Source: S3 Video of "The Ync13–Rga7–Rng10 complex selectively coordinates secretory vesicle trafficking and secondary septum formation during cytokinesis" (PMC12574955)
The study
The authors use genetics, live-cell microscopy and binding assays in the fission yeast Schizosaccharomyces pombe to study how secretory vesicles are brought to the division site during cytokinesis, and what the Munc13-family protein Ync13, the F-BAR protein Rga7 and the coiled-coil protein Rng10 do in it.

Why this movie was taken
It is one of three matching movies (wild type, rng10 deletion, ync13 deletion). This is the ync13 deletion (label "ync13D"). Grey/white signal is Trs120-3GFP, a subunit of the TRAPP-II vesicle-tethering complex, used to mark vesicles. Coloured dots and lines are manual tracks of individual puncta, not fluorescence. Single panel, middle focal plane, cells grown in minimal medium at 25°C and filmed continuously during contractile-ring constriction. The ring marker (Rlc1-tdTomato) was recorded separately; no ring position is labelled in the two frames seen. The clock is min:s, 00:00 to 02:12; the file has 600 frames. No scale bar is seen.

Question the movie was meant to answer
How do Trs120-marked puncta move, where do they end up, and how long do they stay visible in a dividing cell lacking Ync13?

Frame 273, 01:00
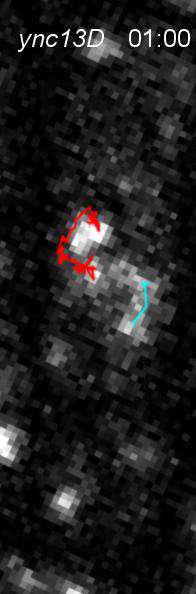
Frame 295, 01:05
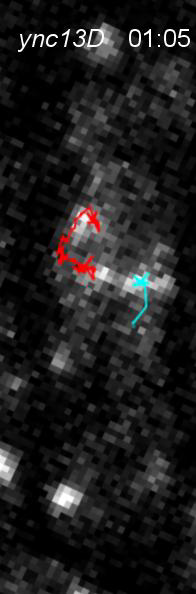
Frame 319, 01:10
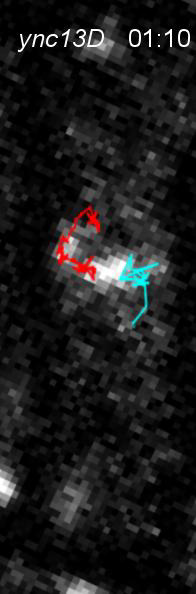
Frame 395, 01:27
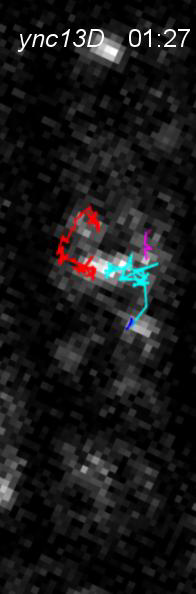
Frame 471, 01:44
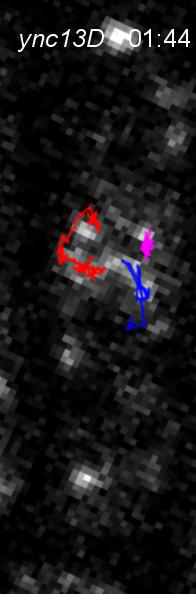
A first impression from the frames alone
Compartments held mid-band may not be at the plasma membrane unless the ring is already nearly closed. Seen: several compartments come to rest near the middle of the cell's width, and the brightest signal at the end is central. Established: while the ring is open, a middle focal plane cuts the furrow membrane only at its two edges, and the centre is open cytoplasm. Inference: either constriction is almost complete, or long-held compartments sit in the opening without docking, for example tethered to one another or to late Golgi. These give opposite readings of slow fusion. The track that jumps across the band at 01:06 and returns would need an open passage, or else was switched to a neighbour.

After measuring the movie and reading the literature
Vesicle-marker spots rest mid-band; membrane contact untested
In one dividing yeast cell lacking Ync13, vesicle-marker spots collect in the middle of the division band, as the paper already reports, but no membrane or ring was filmed with them, and the paper's ring images look filled-in at similar widths, so whether the spots touch membrane cannot be told.

The test this claim needs, a ring or membrane image of this same cell, could not be run. The movie has no ring, and matching its track ends to the plotted cells did no better than random points. Whether the central compartments touch membrane therefore stays open.

What is seen. Fission yeast divides by closing a ring and adding membrane behind it. In this one cell lacking Ync13, the brightest Trs120 signal along the band lies in the central half of the cell in 98.8% of frames 257-600, and in 96.9% of earlier frames. Seven of nine tracks end near mid-cell; two end farther out. The jump near 01:06 fits a switch between neighbouring spots, which exchange brightness from frame to frame, although most frames of the whole movie show only one peak.

The first reader offered two choices: a nearly closed ring, or undocked compartments. A third fits at least as well. In S8A, the middle-plane images of ync13-deletion rings show continuous bars in 4 of 6, a faint blob in 1, and two clear dots only in the widest. A membrane-attached protein can thus appear central in a ring about 1.4-2.2 um wide. This is limited: two of the four bars have brighter ends, and display contrast may fill others. It is an inference, not a measured section thickness.

The nearly closed ring is not favoured, since 6 of 6 rings plotted in Fig 5D are open, and this cell's signal still spans more than half its width while narrowing from 83-96 to 71 pixels. But its own ring is unseen.

The undocked reading has some support: 14 of about 35 plotted end points lie within the ring's width, about 8 well inside. Yet 6 of the 14 come from one cell with a small ring, and about 18 of 35 lie outside. In one of two arrowed S8A cells the summed signal is two lobes and not a central bar. I give it 15-20%.

The wild-type movie also has a central band; the rng10-deletion movie does not, one cell each. Mid-band rest is thus not shown to be an effect of losing Ync13.

The source paper already reports the central accumulation and plots end points against rings. The nearest earlier paper tracked wild-type Trs120 the same way. What is left is a caveat: these end points are called docking sites without a membrane image. An end-on view with a membrane marker would decide.

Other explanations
(a) Compartments held in the open passage without docking. For: 14 of about 35 ync13-deletion end points in Fig 5D lie within their own ring's width, about 8 of them at least 0.3 unit from the ring edge (read by eye). Against: 6 of those 14 come from one cell with a small ring (orange), about 18 of 35 lie outside the ring width and about 3 on its edge, and bars leave the opening unresolved. Likelihood 0.2. 
(b) This cell's ring almost closed. For: signal narrows from 83-96 to 71 px. Against: the vesicle band still spans over half the cell and 6 of 6 plotted rings are open; but this cell's ring is unseen. Likelihood 0.2. 
(c) Jump as one compartment really crossing: <0.15; two spots are often present around those frames. 
(d) Central position made by track overlay: rejected, it remains with coloured pixels masked.

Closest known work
PMC12574955 (source, opened): same marker and position, with rings; does not test membrane contact. PMC4833314 (opened), nearest earlier paper: wild-type Trs120 puncta delivered to the whole furrow with a slight bias just behind the ring during constriction, mainly to the centre during septum maturation; last tractable Syb1 position taken as likely docking and fusion site. Differs in genotype. PMC12132233 (preprint of the source, opened by keyword): same claims. The first Ync13 paper (source reference 58), cited for central Trs120, was not found or opened. Left as new: only the caveat that inside-ring end points do not show membrane contact.

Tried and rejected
Matching this movie's nine ends to the nine-dot orange cell of Fig 5D: rms 0.37, and 68% of random sets fitted as well or better. Matching the cell to S8A or Fig 5C by eye: none convincing. Automatic band widths for wild type and rng10 deletion are spoiled by tracks and neighbouring cells and not used. Automatic track ends were noisy and checked by eye. Withdrawn from my first draft: 'many' end points inside rings as general (it is 14 of about 35, 6 from one cell), and 'most wild-type dots inside' as a count (wild-type dots overlap and were not counted).

